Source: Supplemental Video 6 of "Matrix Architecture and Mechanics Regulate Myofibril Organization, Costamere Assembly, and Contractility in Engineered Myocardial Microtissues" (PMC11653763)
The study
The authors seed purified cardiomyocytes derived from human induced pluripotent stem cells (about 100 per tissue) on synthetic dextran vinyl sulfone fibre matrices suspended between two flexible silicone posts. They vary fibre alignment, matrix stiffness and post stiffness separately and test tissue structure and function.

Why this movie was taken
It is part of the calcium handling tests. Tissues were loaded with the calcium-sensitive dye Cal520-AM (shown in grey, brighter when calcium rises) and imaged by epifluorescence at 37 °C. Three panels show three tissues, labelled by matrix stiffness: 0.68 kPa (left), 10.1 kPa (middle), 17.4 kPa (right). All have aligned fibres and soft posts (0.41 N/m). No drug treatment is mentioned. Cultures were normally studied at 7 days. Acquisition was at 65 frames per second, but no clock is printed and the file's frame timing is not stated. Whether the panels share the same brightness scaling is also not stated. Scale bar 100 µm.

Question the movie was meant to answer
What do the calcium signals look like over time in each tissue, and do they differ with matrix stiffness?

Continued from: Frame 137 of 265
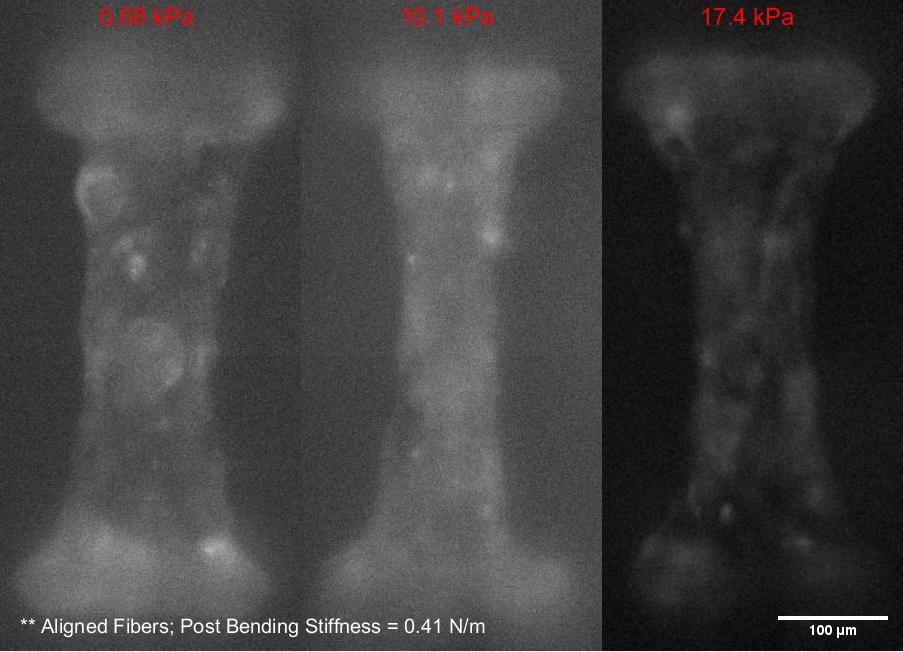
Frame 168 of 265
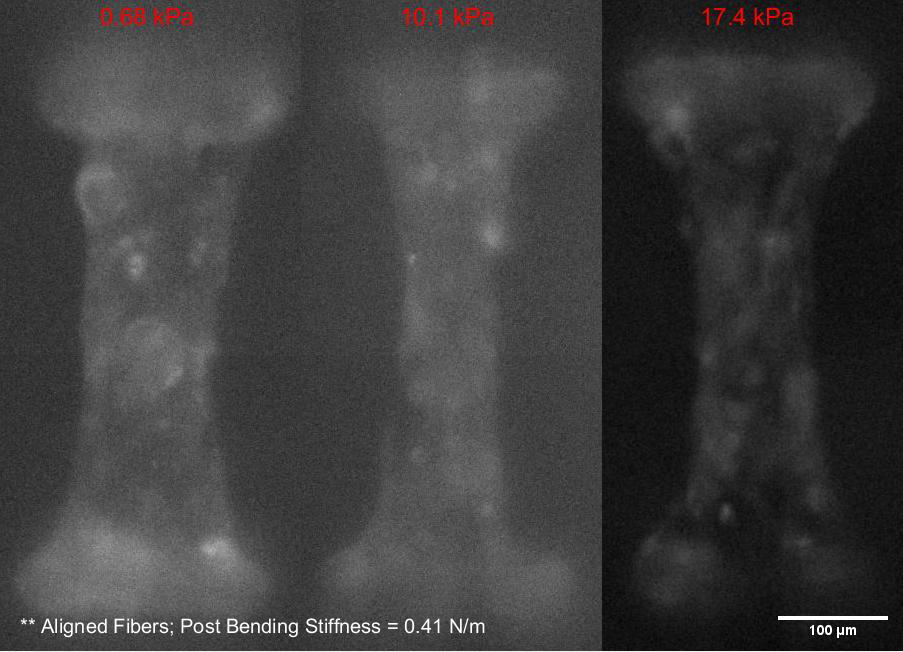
The 10.1 and 17.4 kPa tissues each run through a calcium transient and a contraction in this interval. In the 10.1 kPa strip, Cal520 climbs to a maximum around frames 141-143, sags slowly to about 153, then falls along its whole length, half gone by frame 158, as SERCA and the sodium-calcium exchanger clear calcium. Spots near its two posts approach each other by about 4 and 3 µm, furthest around frames 151-153, and return by 168, the same delayed shortening as in its previous beat.

The 17.4 kPa tissue fires at frame 141: all its strands brighten, stay near peak from 144 to 151, and dim together to near diastole by about 163. This upstroke follows the last by about 53 frames, the same as its first interval, which suggests a regular rhythm, probably set by spontaneously depolarising cells. Its ends draw together by only about 1.5 and 2.2 µm, furthest around frame 153, so the stiffest tissue again shortens least.

The 0.68 kPa tissue shows no firing. About 79 frames have passed since its last upstroke, close to its previous interval, so it should fire soon if its slower rhythm is regular. Consistent rates within a tissue still cannot assign the difference to stiffness.

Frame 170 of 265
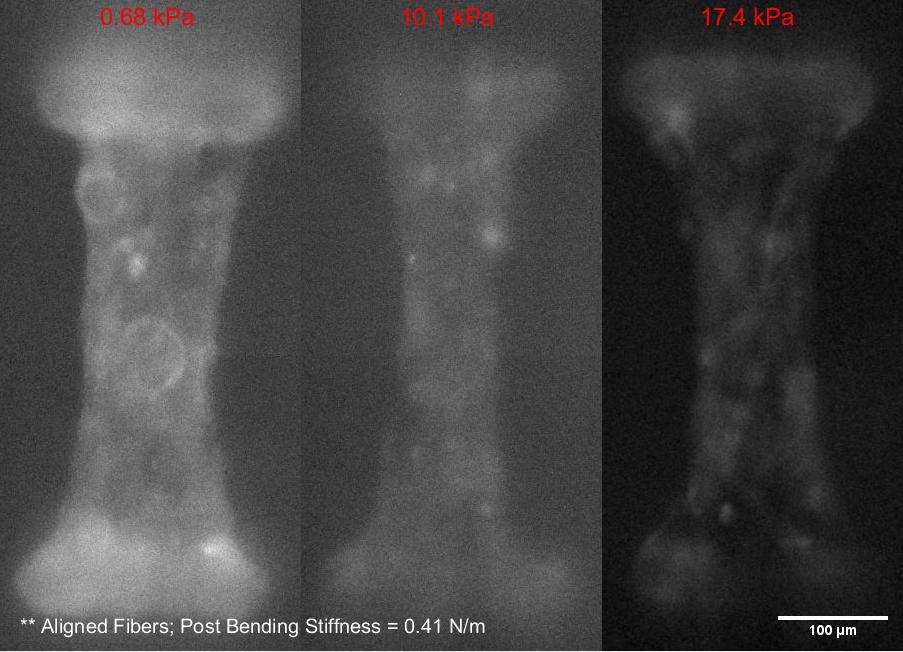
The 0.68 kPa tissue has fired its third transient, as its earlier interval predicted. Cal520 makes about a third of its rise in frame 169 and another third by frame 170 along the strip and at both post-anchored ends. The end nearer the smaller rounded body is again slightly ahead, about half risen in frame 169, so excitation may start near there and sweep the strip in well under a frame. This fits calcium entry triggering ryanodine-receptor release in cells excited almost together through gap junctions. Its two intervals are now about 80 and 81 frames, roughly 1.25 s each if movie frames are camera frames. That regularity suggests a stable dominant pacemaker, probably a few spontaneously depolarising cells that capture the rest of the strip.

The mid-strip rounded body turns from a filled disc into a rim for the third time, so its less responsive interior is a repeatable feature. The strip and its bright spots have not visibly shifted, as expected this early in the upstroke.

The 10.1 kPa tissue continues its slow recovery, and the 17.4 kPa tissue remains near diastole. The soft-matrix tissue beats steadily but more slowly than the stiffest one, still a comparison of single tissues.

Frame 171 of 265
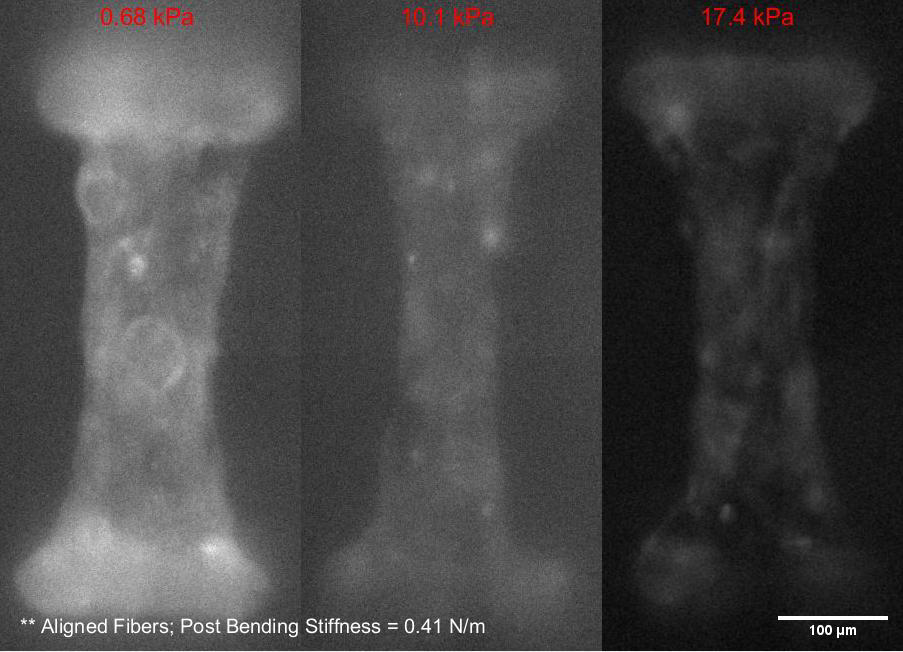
The 0.68 kPa tissue is still climbing its third transient. Cal520 brightens slightly more along the strip and at both post-anchored ends, so calcium entry and ryanodine-receptor release still outpace removal by SERCA and the sodium-calcium exchanger. The gain is smaller than the jump into frame 170, so the steepest release has probably passed, and the earlier beats suggest a slow further climb to a peak more than ten frames from now. The strip's edges and the bright spot near one post hold still, since myofilament shortening became visible only later in both previous beats. The mid-strip body keeps its rim and less responsive interior.

The 10.1 kPa strip stays dim in late recovery, and the 17.4 kPa strands stay near diastole. If the latter's interval of about 53 frames holds, its next firing is due around frame 194, a useful test of its regularity.

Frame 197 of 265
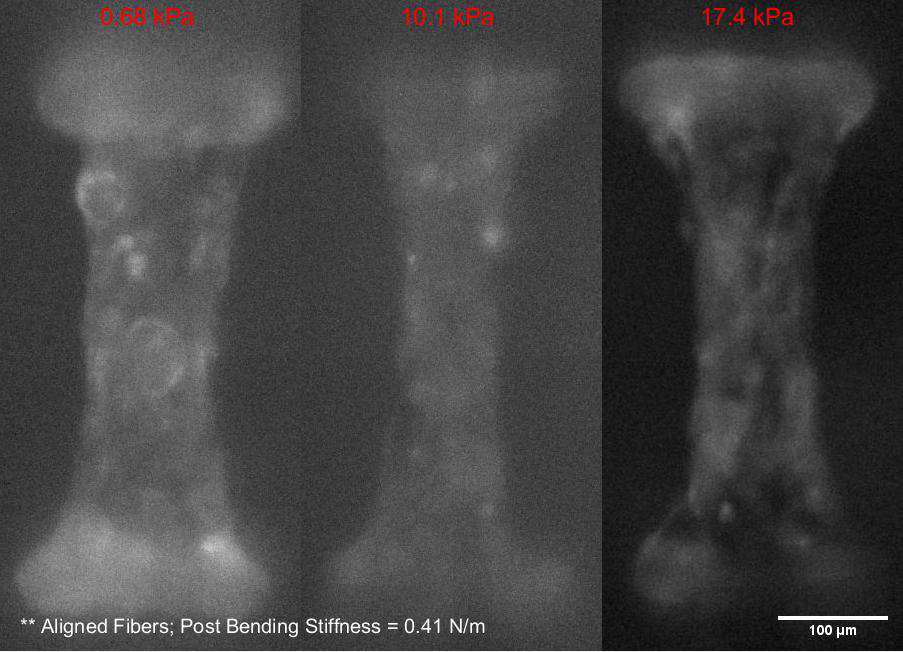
The 0.68 kPa tissue runs its third calcium transient through the same contraction cycle as before. Cal520 creeps up to a maximum around frame 183, starts to fall after 187 and is half recovered by 193 as SERCA and the sodium-calcium exchanger overtake release. The bright spot near one post moves nearly 8 µm toward mid-strip and the opposite end about 4.5 µm toward it, furthest around frames 188-189, and both are more than halfway back by 197. That is 18-19 frames after the upstroke, as in both earlier beats, so the movement is locked to calcium and is not drift. Shortening peaks just as calcium begins to fall, probably because cross-bridges go on building force and bending the soft posts for as long as the plateau lasts.

The 17.4 kPa tissue has fired its fourth transient: its strands are diastolic at frame 192, brighten in 193 and are bright throughout by 197. This matches the prediction, about 52 frames after its last upstroke, which supports a stable pacemaker faster than the 0.68 kPa tissue's.

The 10.1 kPa tissue finishes its decay and stays near diastole.

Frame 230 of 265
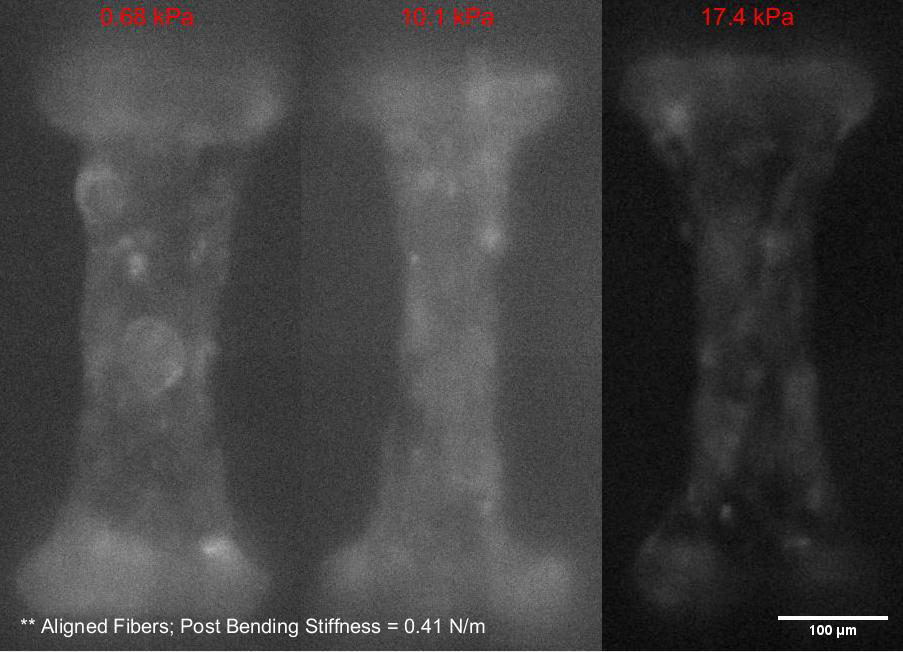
The 10.1 kPa tissue fires again: its strip is still diastolic at frame 208, jumps in 209, is highest around 212-219 and about half recovered by 230. Its interval of about 72.5 frames nearly matches the previous 73.5, so this tissue too probably has one stable pacemaker, with a rate between the other two. Spots near its two posts approach each other by about 3.5 µm each, and edge spots draw in by 1-3 µm, furthest around frames 225-227. This is the same lagged shortening and narrowing as in its earlier beats.

The 17.4 kPa strands hold their plateau to about frame 203, are half recovered by 209 and have lost most of their rise by 213, within 20 frames of firing. Their transient again ends sooner than in the 0.68 kPa strip, perhaps through a shorter action potential or faster SERCA uptake. Their ends draw together by about 1.5 and 2.3 µm around frames 204-206, then relax.

The 0.68 kPa tissue finishes relaxing: Cal520 fades gradually and its post-side spot settles back.

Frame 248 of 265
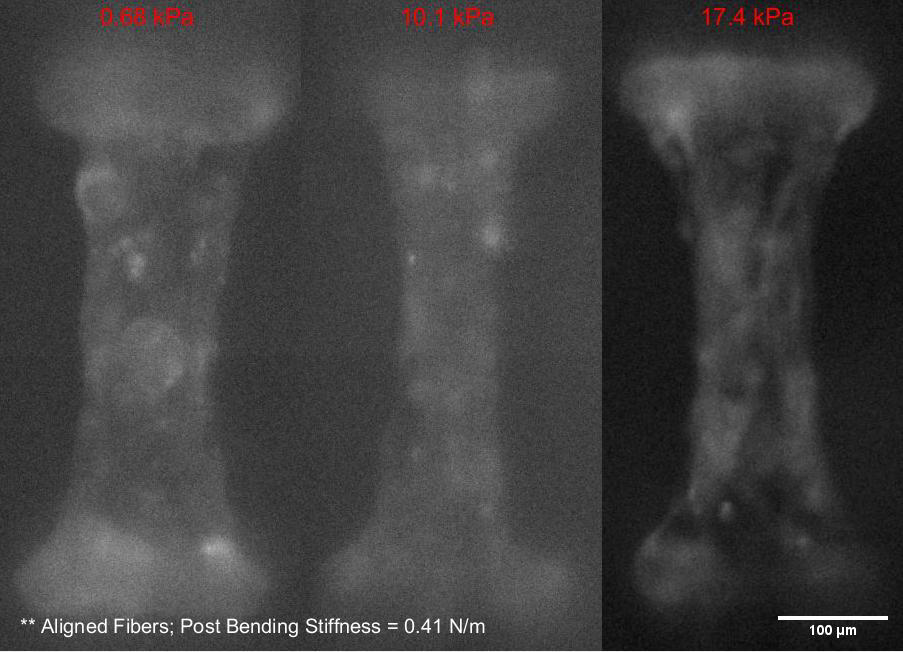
The 17.4 kPa tissue fires its fifth transient. Its strands stay at diastole through frame 241, then Cal520 jumps in frame 242 and is near its peak by 246-248 in the strands and both post-anchored ends, as a shared action potential again triggers ryanodine-receptor release. The interval is about 49 frames, slightly shorter than the previous three of 52-53, so its rhythm is fast and nearly regular with one modestly early beat. Spots near its posts are moving toward mid-strip again, by about 2 µm at one end and 1 µm at the other by frame 248, the same small contraction as in each earlier beat.

The 10.1 kPa tissue finishes clearing calcium, its strip fading gradually toward diastole from about half height. Its ends spread apart and its edge spots move back outward, so the strip lengthens and widens as it relaxes.

The 0.68 kPa tissue remains diastolic. With its 80-81 frame interval, its next firing is due around frame 250.

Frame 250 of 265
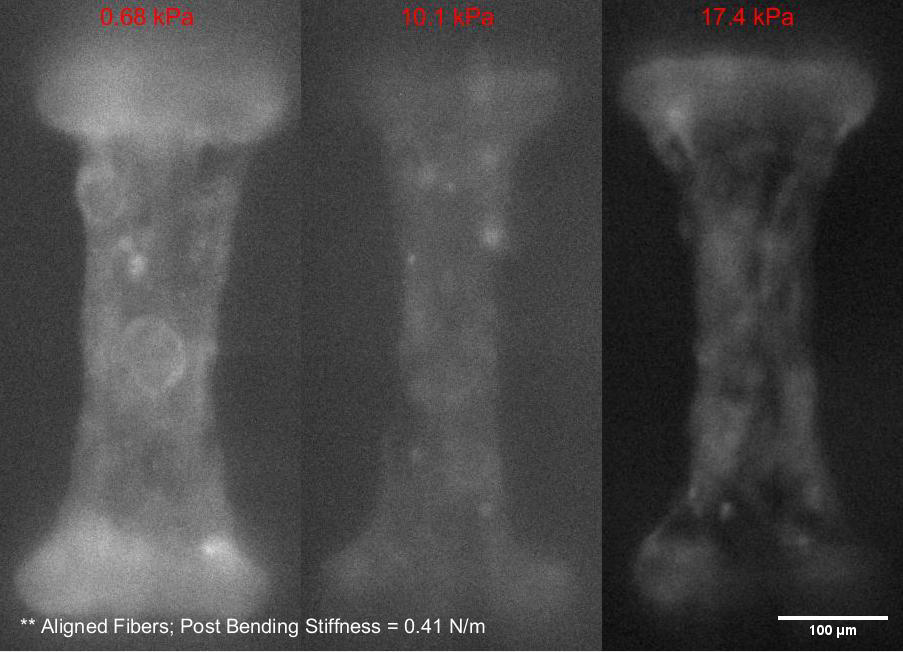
The 0.68 kPa tissue has fired its fourth transient, at the predicted time. Cal520 rises by about a fifth in frame 249, then sharply by frame 250 along the strip and at both post-anchored ends. As in its earlier beats, the end nearer the smaller rounded body is a fraction of a frame ahead. The small first step probably catches the start of calcium entry and release, and the larger one catches ryanodine-receptor release in full swing across coupled cells. Its three intervals are now about 80, 81 and 80 frames, which with the repeated lead at one end suggests one steady pacemaker site near that end. The 17.4 kPa rhythm was almost as steady for three intervals (about 53, 53 and 52) and then came early once, at 49. The mid-strip body becomes a rim again as its surroundings brighten, and the strip has not visibly shortened yet.

The 17.4 kPa strands stay bright near the top of their fifth transient, and the 10.1 kPa strip stays dim late in recovery. Slow against fast remains a contrast between single tissues, so stiffness is only one possible cause.

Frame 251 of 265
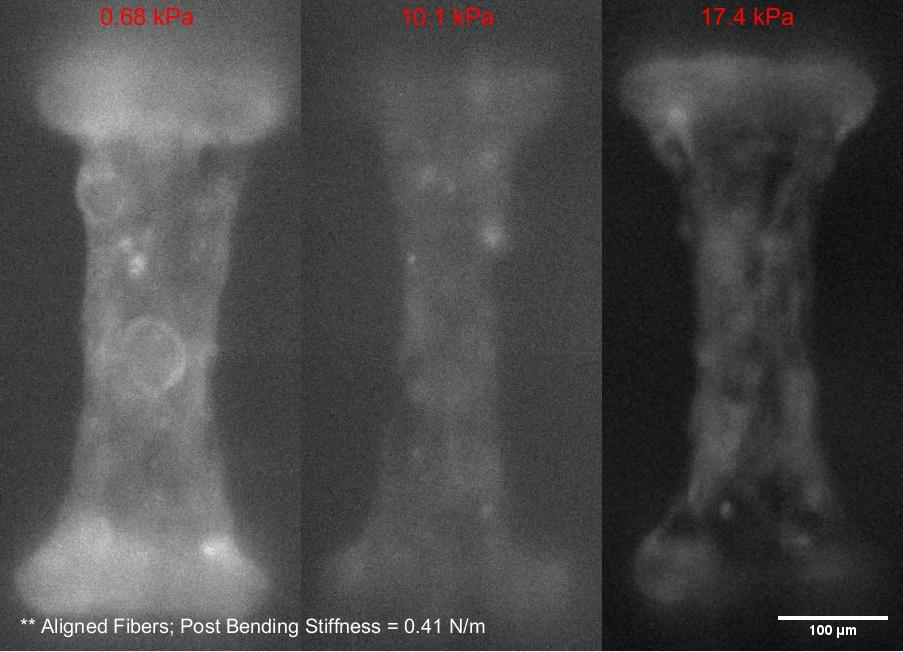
The 0.68 kPa tissue is still in the upstroke of its fourth transient: Cal520 rises further along the strip and at both post-anchored ends. Calcium entry and ryanodine-receptor release therefore still outpace SERCA and the sodium-calcium exchanger, but the gain is much smaller than the jump into frame 250, so the steepest release has probably passed. The same slowing followed the third upstroke, so the beats repeat in shape as well as timing. The strip's edges and the post-side bright spot hold still. Given the earlier 18-19 frame lag, shortening should be greatest just after the movie's last frame.

The mid-strip body's rim looks crisper, which fits rim and surrounding muscle brightening more than the interior.

The 17.4 kPa strands remain bright without a clear further rise, and the 10.1 kPa strip stays dim.

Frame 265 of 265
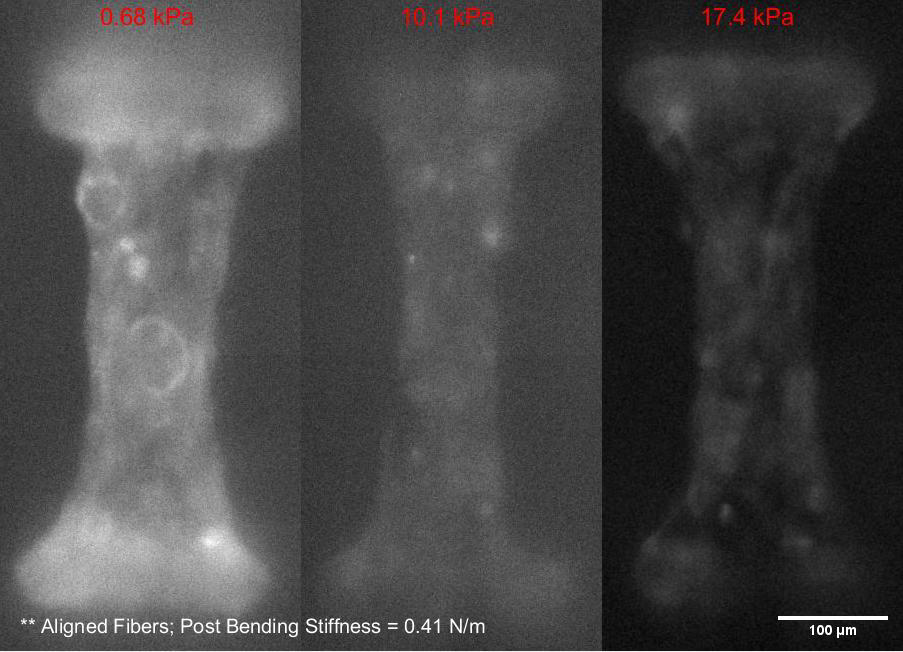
The 0.68 kPa tissue contracts at its predicted time while its calcium is still high. About 15 frames after the upstroke, the bright spot near one post has moved over 7 µm toward mid-strip, the rounded body near the other post has moved about 4 µm the opposite way, and one flank has drawn inward by 3-5 µm. Opposed movements at the two ends show active shortening, not drift. The mid-strip body shifts sideways with that flank and seems to narrow slightly, so the surrounding muscle probably squeezes it.

The 17.4 kPa strands dim together between frames 253 and 260 and are near diastole by 265. Their transient has again ended at an age when the 0.68 kPa strip remains bright, a difference repeated over several beats. Spots near their two posts slip back outward by about 1 and 2 µm, the relaxation of another small contraction.

The 10.1 kPa tissue stays diastolic. Over the movie, the upstrokes repeat every 80, 73 and about 52 frames from softest to stiffest, and both transient duration and shortening fall in the same order. That fits a stiffness effect, but this movie has one tissue each, and shorter transients partly accompany faster beating.

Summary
About 100 iPSC-derived cardiomyocytes form each beating strip. An action potential, probably spread through gap junctions, would trigger calcium entry and ryanodine-receptor release, which Cal520 reports as a fast rise. A plateau follows, then a fall that fits removal by SERCA and the sodium-calcium exchanger. All three tissues fired repeatedly along their whole length, nearly at once. If movie frames are camera frames, the recording lasts about 4.1 s.

The 0.68 kPa tissue fired near frames 9, 89, 170 and 250, about every 1.2 s. The 10.1 kPa tissue opened the movie on the plateau of a beat, then fired near frames 63, 136 and 209, about every 1.1 s. The 17.4 kPa tissue opened in the tail of a beat, then fired near frames 35, 88, 141, 193 and 242, about every 0.8 s. Every tissue shortened with every beat. Landmarks near the two posts converged by about 12, 7 and 4 µm from softest to stiffest matrix, roughly 4%, 2.5% and 1% of their separation. Shortening peaked about 18, 17 and 12 frames after the upstroke, close to the time calcium began to fall, fitting excitation-contraction coupling.

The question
The movie answers this well for these three tissues. Each shows regular, tissue-wide transients with a fast rise, a plateau and a slower fall. They differ in order of stiffness: intervals are about 80, 73 and 52 frames, and calcium stays above half its rise for about 24, 22 and 15-16 frames (roughly 0.37, 0.34 and 0.24 s). Frames 89-116 give the most direct comparison of the softest and stiffest. Beat-to-beat spread within a tissue is far smaller than these differences.

Whether stiffness is the cause needs more tissues, but the paper's other movies support it. Brightfield tissues at the same three stiffnesses beat every 82, 68 and 59 frames, a second 0.68 kPa calcium recording has an interval of 85 frames and a half-height duration of 25, and ten 0.68 kPa tissues in one array differ in period by only about 3%. These are chosen examples, and cell batch could still differ between stiffnesses. Faster beating may itself shorten the transient, although in isolated hiPSC-cardiomyocytes at day 75 action potential duration was similar at 1 and 2 Hz and shortened with rate only by day 90 (PMC6695920). Amplitude cannot be ranked because scaling, background and dye loading may differ.

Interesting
First, shortening falls steeply with matrix stiffness although every tissue has full calcium transients. Stiff fibres may simply resist contraction, shorter transients may leave less time to build force, or the cells may be weaker. In adult rat cardiomyocytes, a day on stiff matrix reduced shortening even after the cells were detached (PMC5509860), so both passive and active causes are possible. The movement difference is secure, its cause is not. Tracking post deflection with calcium under fixed-rate pacing, then softening the matrix, would help.

Second, in the 0.68 kPa tissue the end nearer the smaller rounded body leads the far end by about 0.3-0.5 frame in all four beats. That is 5-8 ms over about 0.44 mm, or 6-9 cm/s, close to values in iPSC-cardiomyocyte monolayers (PMC7844414). With near-constant intervals (80, 81, 80 frames), it suggests a fixed pacemaker near that end. Confidence is low to moderate, because the delay is shorter than a frame and line-by-line camera readout could mimic it. High-speed voltage mapping would test it. The 17.4 kPa rhythm was as steady for three intervals (53, 53, 52), then came early once (49).

Third, the rounded bodies in the 0.68 kPa tissue become rims each time surrounding muscle brightens (frames 9, 89, 170, 250). Their interiors gain only about three quarters as much as the muscle around them, and some of that gain may be out-of-focus light. They may hold uncoupled, dying or non-muscle cells, or dye-containing fluid. Confocal calcium imaging, then troponin, connexin-43 and viability staining, would test this.

